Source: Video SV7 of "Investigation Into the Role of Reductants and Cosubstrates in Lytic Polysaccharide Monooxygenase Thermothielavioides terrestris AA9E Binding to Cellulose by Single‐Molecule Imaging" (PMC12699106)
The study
The authors use single-molecule TIRF microscopy of a purified, dye-labelled fungal LPMO (TtAA9E, a copper enzyme) on algal (Cladophora) cellulose fibrils on coverslips, and test how reductants, cosubstrates and copper affect its binding. No cells are filmed.

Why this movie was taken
It is part of the copper-removal tests. Cy5-labelled apo-TtAA9E was incubated overnight in EDTA and imaged at 10 times the concentration of the first apo-enzyme tests, at pH 5 in glucose oxidase/catalase oxygen-scavenging buffer with 10 mM EDTA and 1 mM ascorbic acid. Single greyscale channel: Cy5 fluorescence (637 nm excitation). The cellulose itself is not labelled. Camera integration was 1 s per image; the file repeats many frames and has no clock or scale bar, so exact timing and scale are unsure. The first frame is dark; the paper does not say why.

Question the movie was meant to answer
Does the EDTA-treated enzyme bind to cellulose fibrils when ascorbic acid is present?

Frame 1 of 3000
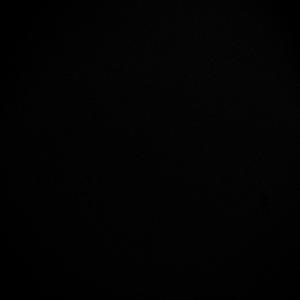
The system is a purified fungal enzyme, TtAA9E, meeting cellulose, the polymer it has evolved to attack. In other work, AA9 LPMOs lie flat against crystalline cellulose and hold a copper ion between two histidines, the histidine brace. A reductant such as ascorbic acid converts Cu(II) to Cu(I), and the reduced copper then uses O2 or H2O2 to break glycosidic bonds oxidatively; reduction often strengthens binding too.

This experiment takes that cycle apart. Overnight EDTA should have stripped the copper, the 10 mM EDTA in the buffer should keep stray metal away, and glucose oxidase/catalase depletes both oxygen cosubstrates. Ascorbic acid is present but should have little copper to reduce. If Cy5-enzyme still collects on fibrils, either binding does not need copper or some enzyme kept its copper. The Cladophora fibrils are unlabelled, so they would show only as lines of bound enzyme; molecules diffusing freely blur into haze during the 1 s exposure.

For now the enzyme's state cannot be read. The recording is almost black, and brightening brings up only a broad, uneven glow and compression blocks, with no convincing spots or fibril-like lines. Excitation was probably off or blocked, so this darkness is neither evidence of non-binding nor a zero-binding baseline.

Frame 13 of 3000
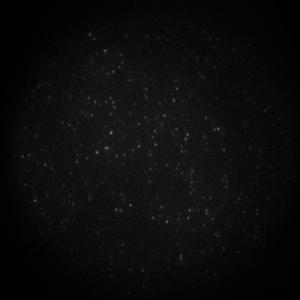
Cy5-labelled TtAA9E is now visible at the surface as scattered small spots, each probably one enzyme or a small cluster held still long enough to register in a 1 s exposure. The spots all appear together across the lit area, on a faint haze that probably includes enzyme diffusing in solution. Such synchrony fits excitation switching on over molecules already attached, not a wave of binding, which supports the earlier reading of the dark start.

Where the enzyme sits matters more than how much is there. Most molecules lie singly or in loose groups, without the long, densely lined tracks expected if fibrils were heavily decorated. A few short rows could be enzyme strung along cellulose, but chance alignment and nonspecific sticking to glass could also explain them, especially at tenfold higher concentration. The spots keep their positions once lit, but because the file repeats images, this gives no dwell time yet. Copper-independent binding to cellulose therefore remains unproven.

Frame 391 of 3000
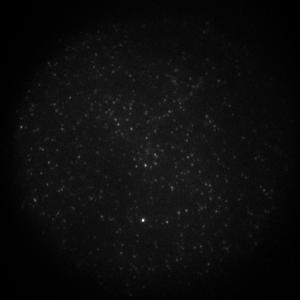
The Cy5-labelled enzyme is exchanging at the surface while slowly accumulating there. About two thirds of the places occupied at the start are now empty, others have filled, and roughly a fifth of the first molecules have stayed lit throughout, so a stable minority sits beneath the turnover. The bound number climbs fairly steadily, from about 160 to 245 spots in the well-lit centre. Individual spots keep the same brightness, so the rise means more held enzyme rather than stronger illumination. Arrivals from solution therefore slightly outnumber losses by release, bleaching or blinking.

A faint, slanting row in the upper centre probably marks a cellulose fibril. Single images show it patchily, but averaging neighbouring images reveals it within the first tens of frames, bending partway and running on toward the centre. It carries about three times as many spots per area as the surface beside it. Weak cellulose binding is now likelier than I allowed earlier, although the scattered majority could still be on glass, and copper-retaining enzyme remains possible.

One far brighter object arrived abruptly around frame 156 and stayed put, more likely an aggregate or heavily labelled particle than one enzyme.

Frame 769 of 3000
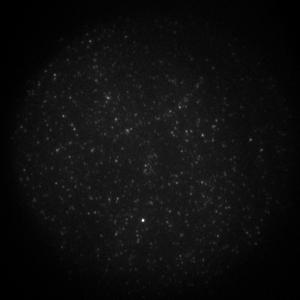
The Cy5-labelled enzyme is building up at the surface, from about 245 to 330 spots in the well-lit centre, because arrivals still outpace losses. Somewhat more than half of the places occupied at the start of the interval are empty at the end, but over a third of the molecules stay lit all the way through. The population is therefore mixed: some visits are short, and other molecules, or sites that refill at once, hold much longer.

The slanting row now makes a stronger case for cellulose. Enzyme marks the same bent path throughout the interval in averaged images, with single images showing changing patterns, most densely on the lower limb about halfway through. Spots near the bend stay bright from about frame 480 onward, while others come and go. A fibril with both brief and long-lived binding fits this better than chance alignment on glass. In the current frame, spots also extend the line toward its lower left.

A small central patch also stays occupied, but it has no fibril shape and could be cellulose debris or sticky glass. Binding may come from the protein's cellulose-facing surface without copper, or from a copper-retaining minority; this movie cannot separate them. The bright particle remains fixed.

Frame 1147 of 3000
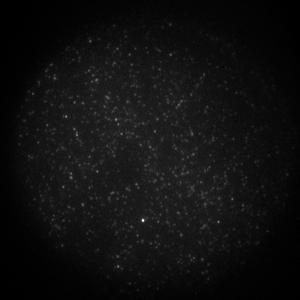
The EDTA-treated enzyme is outlining what is probably a cellulose fibril. Along the slanting row noted earlier, the Cy5 signal thins by about a third around frame 950 and then recovers. It does not vanish, because averaged images keep the whole bent path visible, and part of the patchiness in single images is noise from few molecules. Later the row becomes a thin, gently bent line reaching farther toward its upper right end, before appearing as a few short stretches now. Chance sticking to glass would hardly follow so long a path, and the shifting bright points along it argue against steady fibril autofluorescence or scattered light as the whole signal.

The smooth line could come from many brief visits merging within a 1 s exposure, from closely spaced stationary molecules, or from molecules sliding; these images cannot tell which. Lining stays sparse: the path holds roughly two to three times as many spots per area as the surface beside it.

Elsewhere, enzyme continues to accumulate, from about 330 to 400 spots in the well-lit centre. Around half of the occupied places are the same at both ends of the interval and more than a third stay lit throughout, so long stays or quickly refilled sites are common. Whether the bound enzyme truly lacks copper remains open.

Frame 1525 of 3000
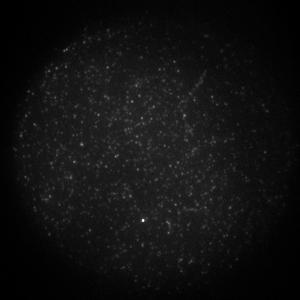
The EDTA-treated enzyme keeps lining the probable fibril, most strongly at its upper right end, which brightens early in the interval and stays lined to the end as a thin, nearly continuous streak. The lower limb dims by about a quarter but remains traceable in averaged images, running toward the centre. Occupancy has therefore shifted along one fibril rather than leaving part of it. Accessible cellulose may differ along its length, or the shift may be chance with few molecules.

A second, fainter row hangs from the bend of the fibril and slants down toward the lower right. Enzyme marks it most clearly from about frame 1280 to 1400, then less strongly. A side branch or a crossing fibril would suit this, but the crowded surroundings make chance alignment possible. The row of spots rising through the centre toward the bend is better read as the fibril's own lower limb.

Sparse lining could mean weak binding, few binding-competent molecules or bleaching. Elsewhere, accumulation continues more slowly, from about 400 to 460 spots in the well-lit centre, with nearly 40% of the starting molecules lit throughout. The enzyme's copper state stays unresolved.

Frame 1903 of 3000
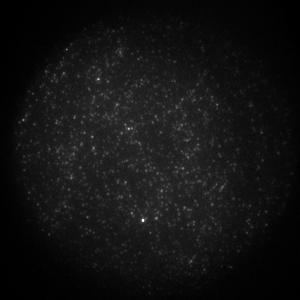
The EDTA-treated enzyme still lines the probable fibril, with small shifts along it. The upper right end stays lined through the interval; in the current image it looks broken, but averaging neighbouring images shows only modest weakening. The lower limb also remains lined throughout and carries clear separate spots late. At its lower left end, a site in the centre brightens markedly from about frame 1780 and stays bright, so enzyme, perhaps several molecules, is collecting where the line runs out. This could be an exposed patch of the same fibril or debris beside it.

Two short, roughly parallel streaks toward the lower right become clear, one before and one around mid-interval, and persist to the end. Their slant resembles the fibril's, so they may be small cellulose fragments holding a few molecules each. A short curved object lower down disappears early, through enzyme loss, bleaching or detachment. The side row hanging from the bend remains faintly marked.

Elsewhere, the rise in bound enzyme has nearly levelled off, at about 460 to 475 spots in the well-lit centre, although crowding may hide some. More than 40% of the spots stay lit throughout, while the others turn over. Copper content remains untested.

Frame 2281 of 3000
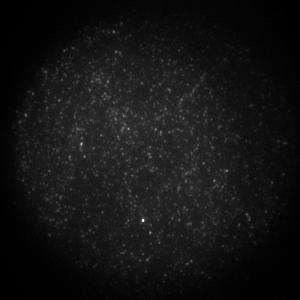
The EDTA-treated enzyme keeps lining the upper right end of the probable fibril, which is strongest around frame 2010 and now forms a thin, slightly bent streak. The lower limb is lined well at the start and loses about half of its signal by late in the interval, though averaged images can still follow it. Occupancy that changes on one limb while the other holds still fits a few molecules coming and going on cellulose, and the steadier upper end may be the better exposed part.

The two short parallel streaks are hard to pick out in single images but persist in averaged ones, weakening slowly and partly breaking into spots. Cellulose fragments that stay put and lose some of their enzyme, through release or bleaching, would explain this.

The central site at the lower end of the line dims by about a quarter and flickers in place. Rebinding, dye recovery or bleaching within a small group of molecules could each contribute. Enzyme also gathers loosely beside it. Elsewhere, accumulation resumes, from about 475 to 550 spots in the well-lit centre, while roughly 40% of the starting spots stay lit throughout. Binding continues, but its dependence on residual copper remains untested.

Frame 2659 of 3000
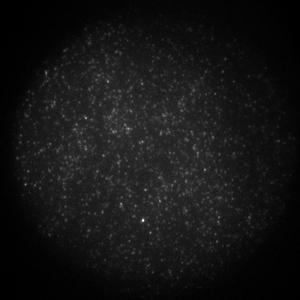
The EDTA-treated enzyme lines the upper limb of the probable fibril steadily through this interval. Single images around mid-interval make the line look like scattered spots, but averaged images show no loss. The lower limb is the part that changes: it is weak at the start and nearly doubles by about frame 2590, so enzyme is being added along the stretch running toward the centre. Gain this late shows that binding-competent, fluorescent enzyme is still available and that bleaching has not exhausted the supply.

The central site stays occupied throughout and lies where the lower limb meets the centre, so it may belong to the same fibril. Beside it, a short slanted streak brightens from about frame 2320, is strongest between 2400 and 2440, then falls back to about half by 2520 and remains weakly marked. A small cellulose fragment that captured several molecules and lost some of them would fit, though bleaching could also dim it.

Elsewhere, bound enzyme is close to level, at about 550 to 565 spots in the well-lit centre, while the haze still rises slightly. About 40% of the starting spots stay lit throughout. Sparse binding, partly brief and partly long-lived, persists under EDTA, but residual copper cannot be excluded.

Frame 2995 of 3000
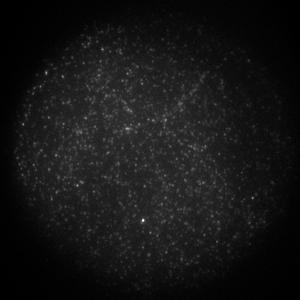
The EDTA-treated enzyme binds the probable fibril more densely as the recording ends than in any earlier interval. The upper limb gains the most, peaking within the last few dozen frames, and a bright site at the bend strengthens to a maximum around frame 2780, then dims by about half without going dark. Several molecules gathering at one spot, then partly leaving or bleaching, would fit. The lower limb is lined too, and separate spots carry it onward to the central site.

That site stays occupied and becomes elongated, along a direction that continues the line. I first treated it as separate debris or sticky glass, but it probably lies on the same fibril or on one crossing it; gaps between spots still allow chance alignment.

Elsewhere, bound enzyme rises slightly further, to about 595 spots in the well-lit centre, and half of the starting spots stay lit throughout. Turnover therefore runs alongside a growing long-lived population. The movie supports sparse binding to cellulose, slowly increasing, with ascorbic acid and EDTA present at this high enzyme concentration. It cannot show whether ascorbic acid is needed or whether the bound molecules lack copper; that takes no-reductant and copper-loaded comparisons, plus a direct copper measurement.

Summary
TtAA9E is a copper enzyme that oxidatively cuts cellulose. In another AA9 LPMO, ascorbic acid reduction strengthened cellulose binding, but the EDTA-stripped enzyme showed no such enhancement [PMC5798298]. Here EDTA should have removed most of the copper, and oxygen was scavenged. Times are frame numbers, because the missing clock prevents conversion to seconds.

Frame 1 is dark and uninformative. By frame 13, Cy5-enzyme appears as scattered spots, probably already attached. From then on enzyme accumulates, from about 160 spots in the well-lit centre at the start to 245 by 391, 460 by 1525 and almost 600 at the end, while the haze doubles. Spot brightness stays constant, so brighter illumination does not explain the rise. Turnover continues, but over each interval from 391 onward more than a third of the spots remain lit, rising to half at the end.

A bent, slanting row marks a probable fibril. Averaged images show it from the first tens of frames and in every interval after that. Its patchiness varies, but it never disappears, and its excess signal over the adjacent surface grows more than twofold. A bright particle, probably an aggregate, arrived near frame 156 and stayed fixed.

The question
Probably yes, though sparsely. The EDTA-treated enzyme appears to bind cellulose with ascorbic acid present. The best evidence is the same bent path, lined throughout and two to three times denser in spots than its flanks for much of the movie, while parallel paths beside it show no comparable line. Growth and shifting bright sites argue against steady autofluorescence as the whole signal.

Most spots follow no fibril and may be on glass, and the unlabelled cellulose means the fibril itself is inferred. The movie cannot show that ascorbic acid causes the binding, that the bound molecules lack copper, or how affinity compares with copper-loaded enzyme. The matching movie without ascorbic acid (SV6) shows a rise of about 1.5-fold in spots and a faint, short row. Ascorbic acid is therefore not clearly required, but single fields with different starting levels cannot measure its effect. The high concentration could reveal weak binding or a copper-retaining minority.

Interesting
First, surface enzyme rises almost fourfold in spot number, on the fibril and off it. Slow adsorption to glass, or binding to small cellulose fragments, could explain the off-fibril part. I am confident of the rise but not of its cause. Counting spots on cellulose-free coverslips, with buffer pH monitored, would test it.

Second, bound enzyme is mixed. Some spots vanish within tens of frames, while others last hundreds, including sites at the fibril's bend and lower left end. Strong binding sites, small aggregates or rapid refilling could all explain the long stays. I am fairly sure of the mixture, not of the mechanism. Two-colour labelling, to see whether a lit site exchanges molecules, would separate them.

Third, the upper right limb is lined more evenly than the lower limb from about 1150 onward. That end may expose more of a binding face or defects, but few molecules are involved, so my confidence is low to moderate. Labelling the cellulose and mapping many binding events along it would test this.

